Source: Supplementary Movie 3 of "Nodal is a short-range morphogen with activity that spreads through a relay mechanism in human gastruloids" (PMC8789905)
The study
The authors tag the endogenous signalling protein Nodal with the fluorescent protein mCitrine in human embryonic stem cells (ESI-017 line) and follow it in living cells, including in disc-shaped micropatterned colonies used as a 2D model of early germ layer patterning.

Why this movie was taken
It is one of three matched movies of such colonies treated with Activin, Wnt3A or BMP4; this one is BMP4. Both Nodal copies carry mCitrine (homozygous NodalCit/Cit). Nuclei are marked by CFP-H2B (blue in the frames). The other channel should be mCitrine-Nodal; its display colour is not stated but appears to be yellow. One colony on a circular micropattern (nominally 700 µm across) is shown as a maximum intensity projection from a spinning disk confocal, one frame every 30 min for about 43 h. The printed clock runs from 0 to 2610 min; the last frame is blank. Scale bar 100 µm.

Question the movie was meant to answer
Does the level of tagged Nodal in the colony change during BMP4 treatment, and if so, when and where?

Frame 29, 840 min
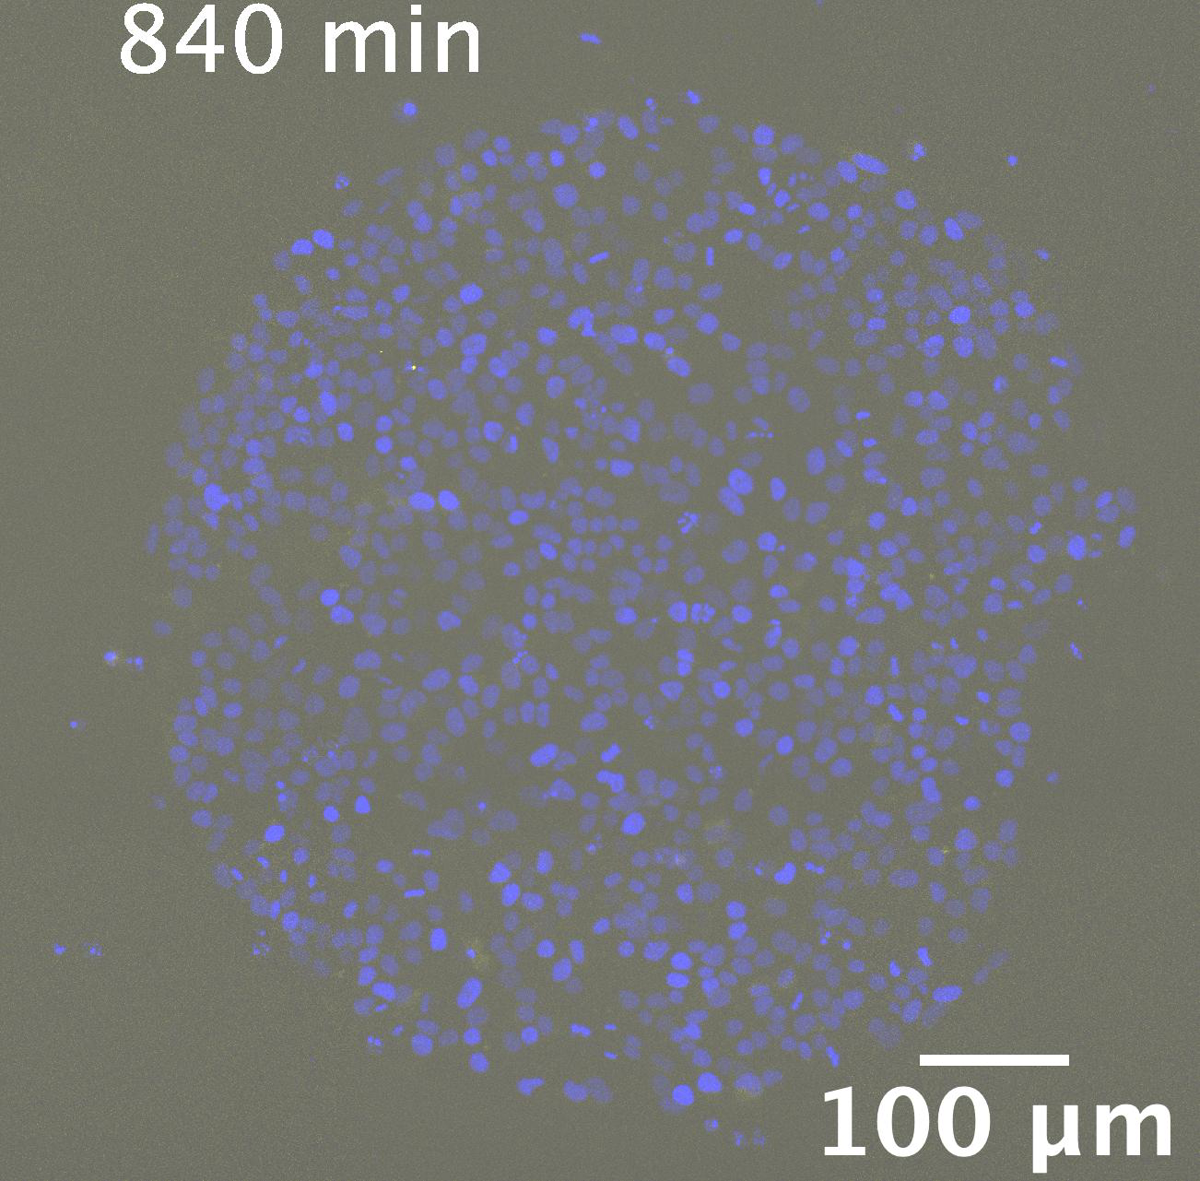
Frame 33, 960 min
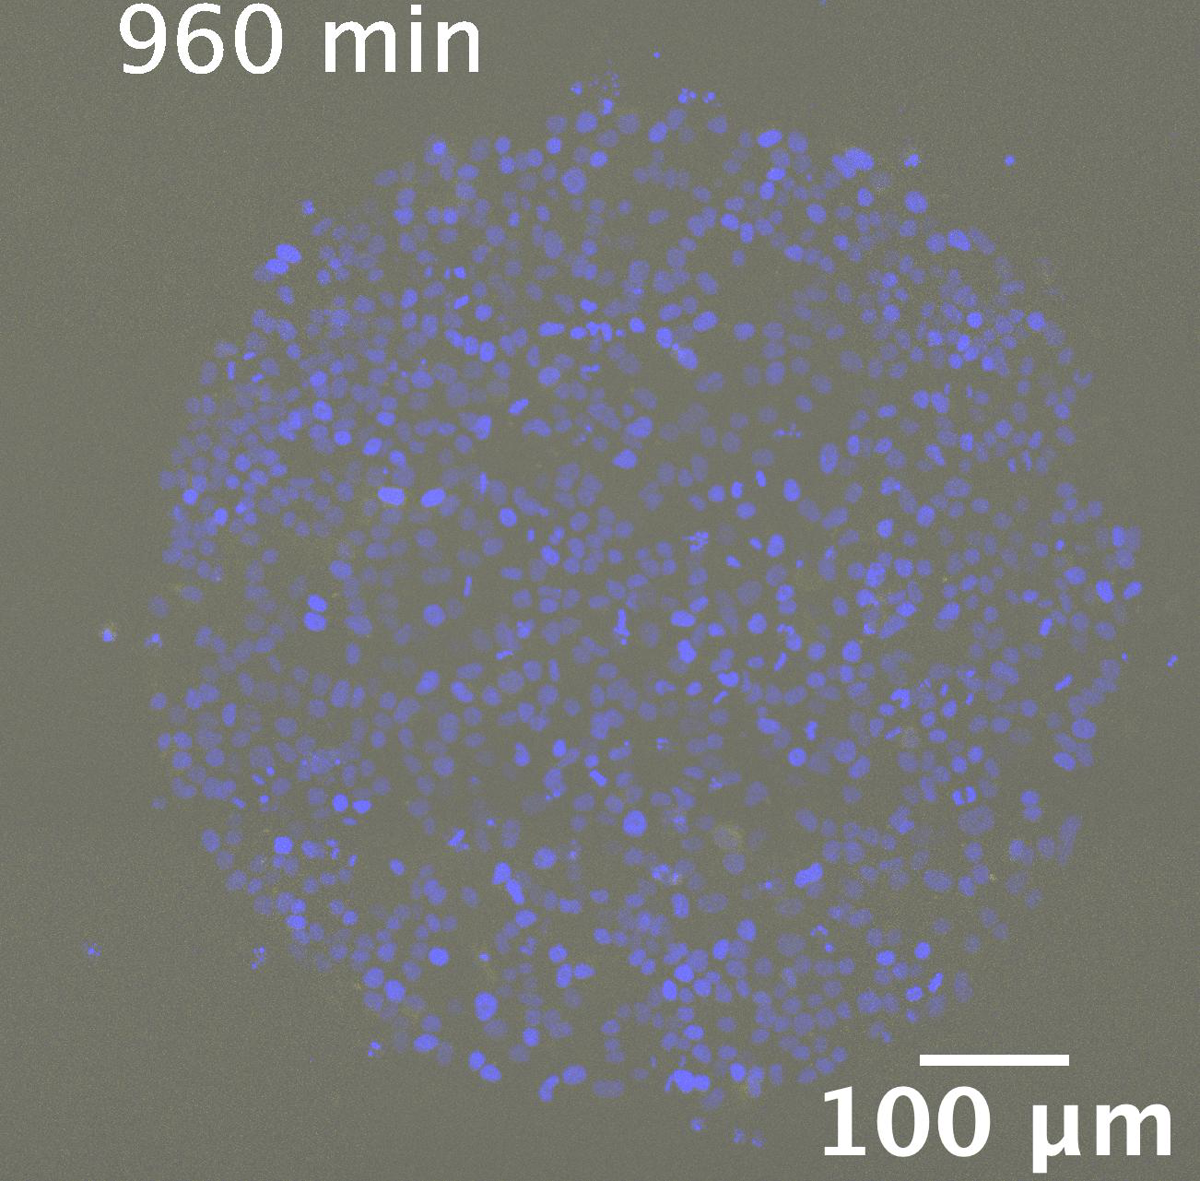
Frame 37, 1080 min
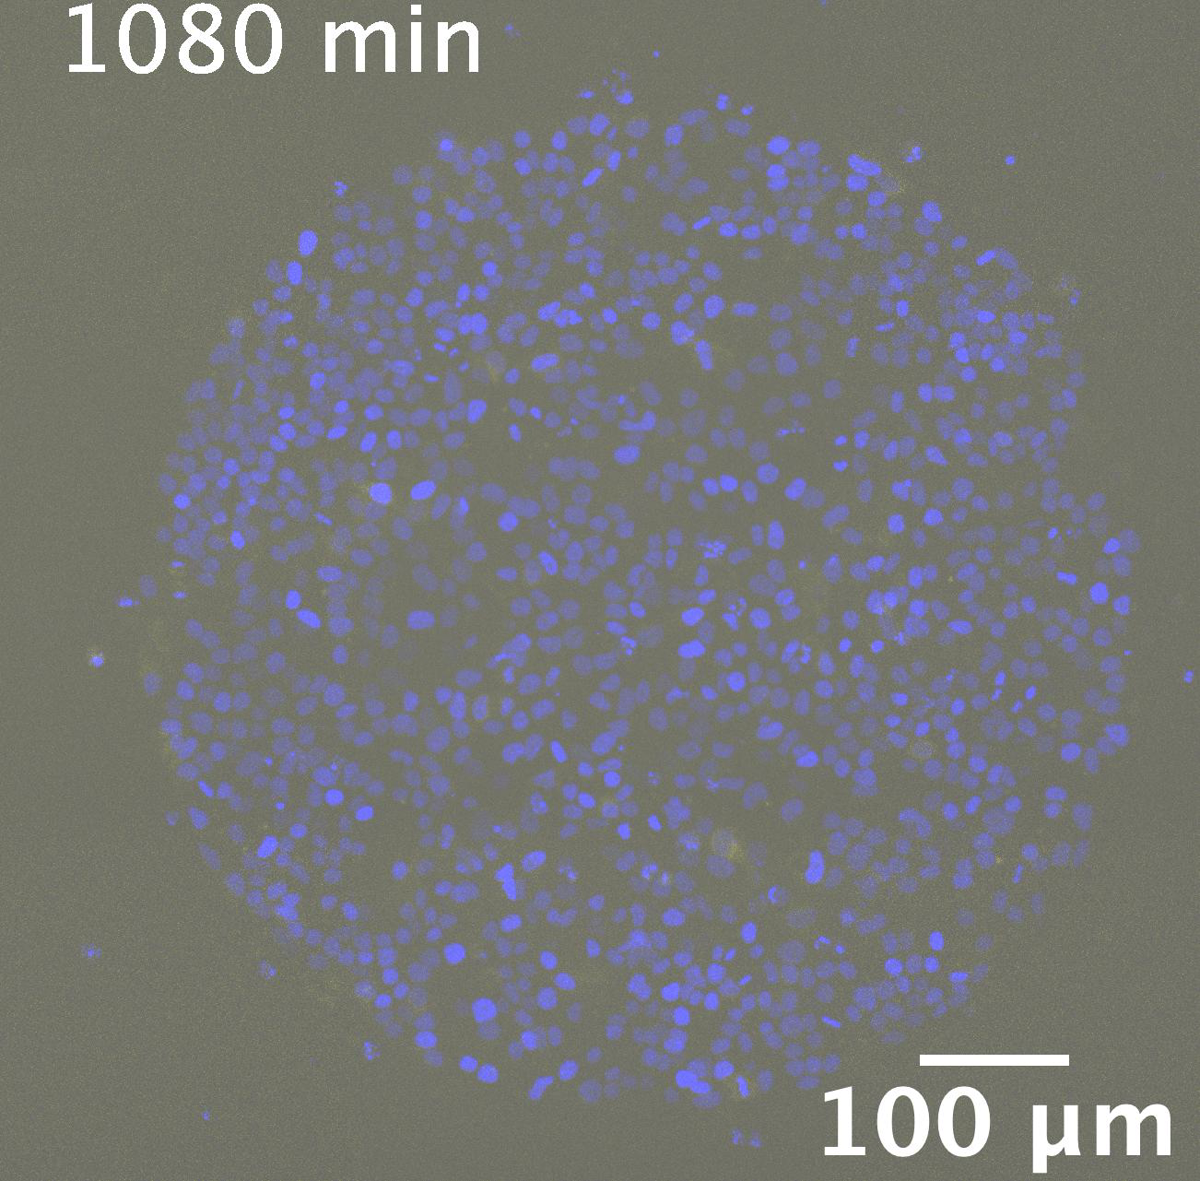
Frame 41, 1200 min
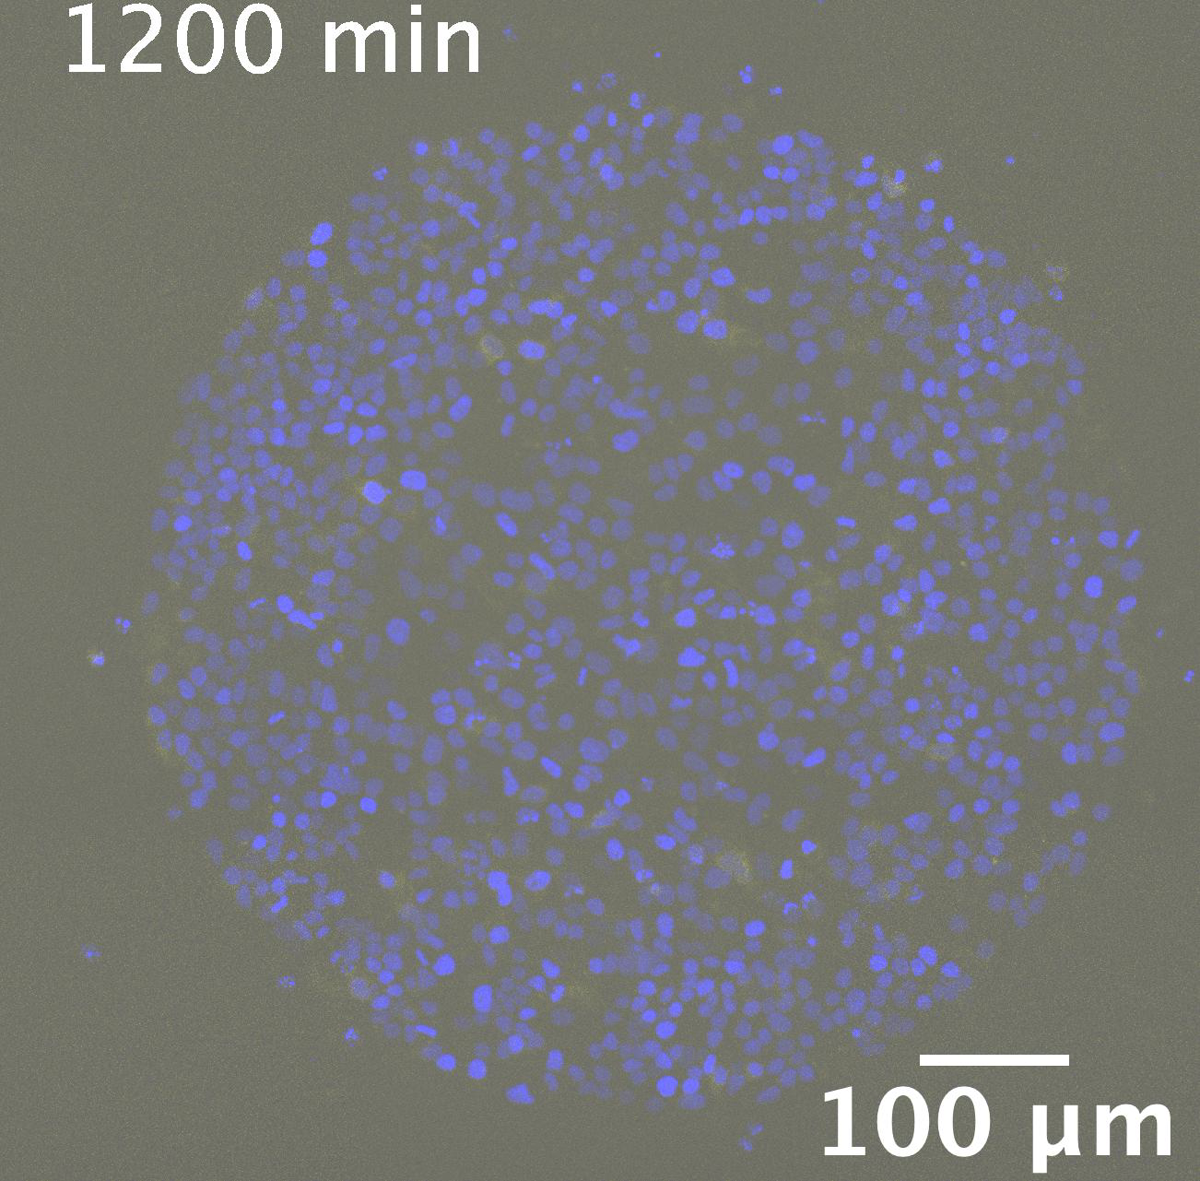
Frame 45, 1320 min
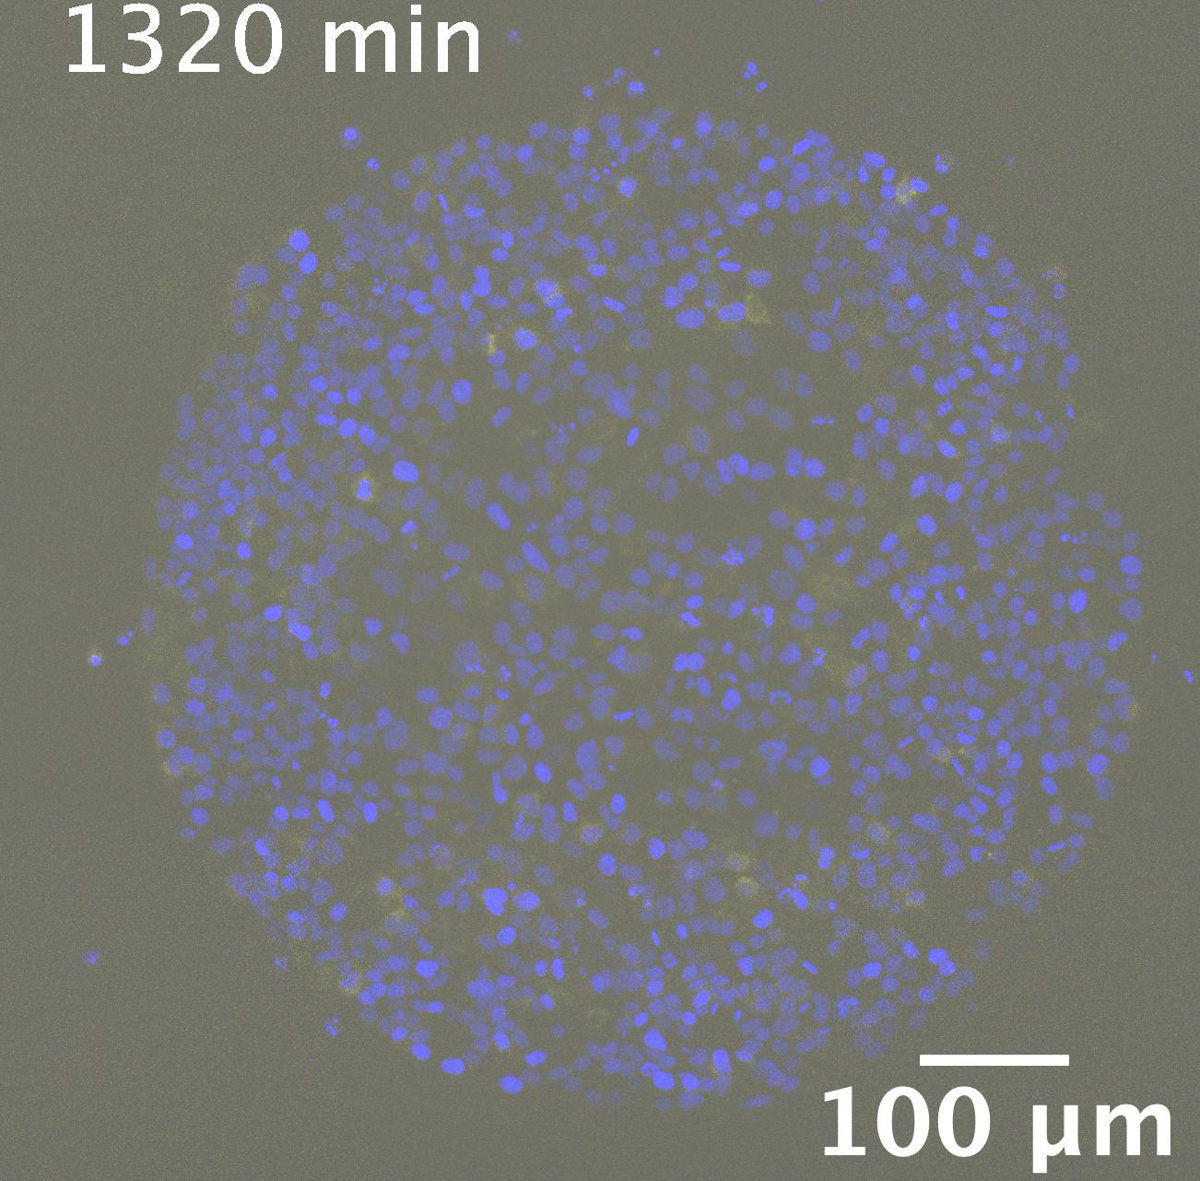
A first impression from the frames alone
A single weakly mCitrine-positive cell seems to precede the first Nodal island by about 10 h and ends up in its inner edge. Placing the notes' events side by side suggests one lineage. A weak mCitrine patch around a large intact nucleus holds nearly the same position from about 840 to 1200 min. A positive cell at that spot rounds up at 1260 min and divides by 1290 min, and its daughters keep the signal. The lower-right island then assembles beside and outward of this spot from about 1470 to 1770 min. The early patch is therefore less likely to be debris and may be a rare early producer. Nodal is known to activate its own expression, so early producers could bias where the ring starts. That is inference: the island's brightest cell lies some distance away and may have switched on independently, and identity is inferred from position at 30 min sampling.

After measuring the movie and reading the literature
An early Nodal cell neighbours the ring's first patch
In one stem-cell colony a single cell faintly showed the signal protein Nodal hours before the Nodal ring formed, and its two daughters kept it, but whether this cell helped start the ring's first bright patch is untested and the order of events speaks against a simple spread from it.

What is missing comes first. Only one BMP4 colony is available, so the idea that an early cell founds the first patch of the Nodal ring cannot be tested for cause or repetition. My association test was also too weak to decide: it failed its own positive control.

The cell itself is real (one lineage, one division). A large pale nucleus in the lower interior carries a faint rim of tagged Nodal, secure from about 690 min and steady from about 1050 min. It rounds up at 1260 min and is two cells at 1290 min, and both of two daughters stay positive until at least 1740 min. This argues against debris, and the signal survives subtraction of nuclear-marker bleed. The first reader was right about a living early positive lineage. It drifts about 55 um, however, and is one of several early positive spots.

For this one patch, simple outward spread from the lineage does not fit. The core starts about 40 um away, and the gap beside it on the lineage side brightens after the core in 20 of 20 settings, which are repeated looks at one event. A second early cell on the far side becomes the brightest. The patch is no closer to early spots than chance, and 0 of 6 patches are at p < 0.05.

Several results lean the other way. The lineage is first and its surroundings later rank at the 94th to 97th percentile. Signal next to the lineage, which includes a daughter, is as early as the core or earlier. Early spots lean towards richer later surroundings in 12 of 12 comparisons, two at p 0.04, and less so once row effects are removed. Relay through cells too faint to see, or a shared local cause, remains possible. Edge retraction nearby was positively but not significantly related.

An imaging fault matters too. A dim band ends in a step near row 836-841, with a like step in all three movies, even outside cells. The cell crosses it while brightening and the patch's straight upper border lies on it.

Scattered early cells appear in both other movies, and the paper's Fig. 5a shows scattered Nodal mRNA at 12 h and a patchy ring at 24 h. Uneven early onset is thus ordinary here. The paper plots radial means and reports relay, but I found no such lineage in it or in eight literature searches.

Verdict: the early lineage is seen; seeding is not shown and, as simple spread, is unlikely here. Tracks across many colonies, and removal of early cells, would decide.

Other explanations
1. The lineage seeds or helps seed the island by relay, about 15%. For: first in time, close by, relay exists in this system, and the leanings listed above. Against: gap later than core, second early cell, no excess closeness. Low-level or out-of-plane relay cells could be invisible.
2. A shared local cause (niche, density, edge retraction at lower right) makes both the early cell and the island, about 12%. Retraction reached 0.43 of the outer zone at about 30 degrees. Repaired test r 0.11-0.41, rotation p 0.25-0.12: positive in all 4 frames, not significant. Earlier p 0.01-0.03 came from faulty edge detection.
3. Shading at the seam makes this island look first, about 5%. It contributes, but the lower-right sector stays strongest after a rough gain correction.
4. Debris or autofluorescence, about 3% for this cell: against it are the intact nucleus, division and 2 of 2 positive daughters. It may apply to other blobs, such as (480,900) and (730,980), which fade.
5. CFP bleed-through, under 1%: pale nucleus, cytoplasmic rim, survives subtraction.

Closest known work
Nearest: PMC8789905 (source, opened): same movie; Nodal relay and autoregulation; scattered early Nodal mRNA visible in Fig. 5a at 12 h. Left as new: one live lineage that turns on early, divides and keeps signal (n = 1), and the onset order beside it. PMC6814242 (opened, passages): BMP starts inward WNT and NODAL waves, not due to cell movement; the passages read do not describe pioneer cells. PMC6234031 (opened, passages): single-cell SMAD reporters on micropatterns; tracks transducers, not Nodal protein. PMC9106331, PMC6822778, PMC6759502 (not opened, openings seen): Nodal in micropattern fates, line-to-line variation, and prior cell state biasing fate; no claim made beyond those openings.

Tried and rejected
Edge-retraction link: a check (p 0.01-0.03) had faulty edges; a check had a wrong radius (572 px); the repaired a check is not significant. Rotation test of early blobs: 2 of 12 pairs at p 0.04, none corrected for multiple tests; the positive control also fails (0.66, p 0.08), so it is uninformative. Counting positives over the whole movie: label and CFP artefacts. First script failed on a missing module.

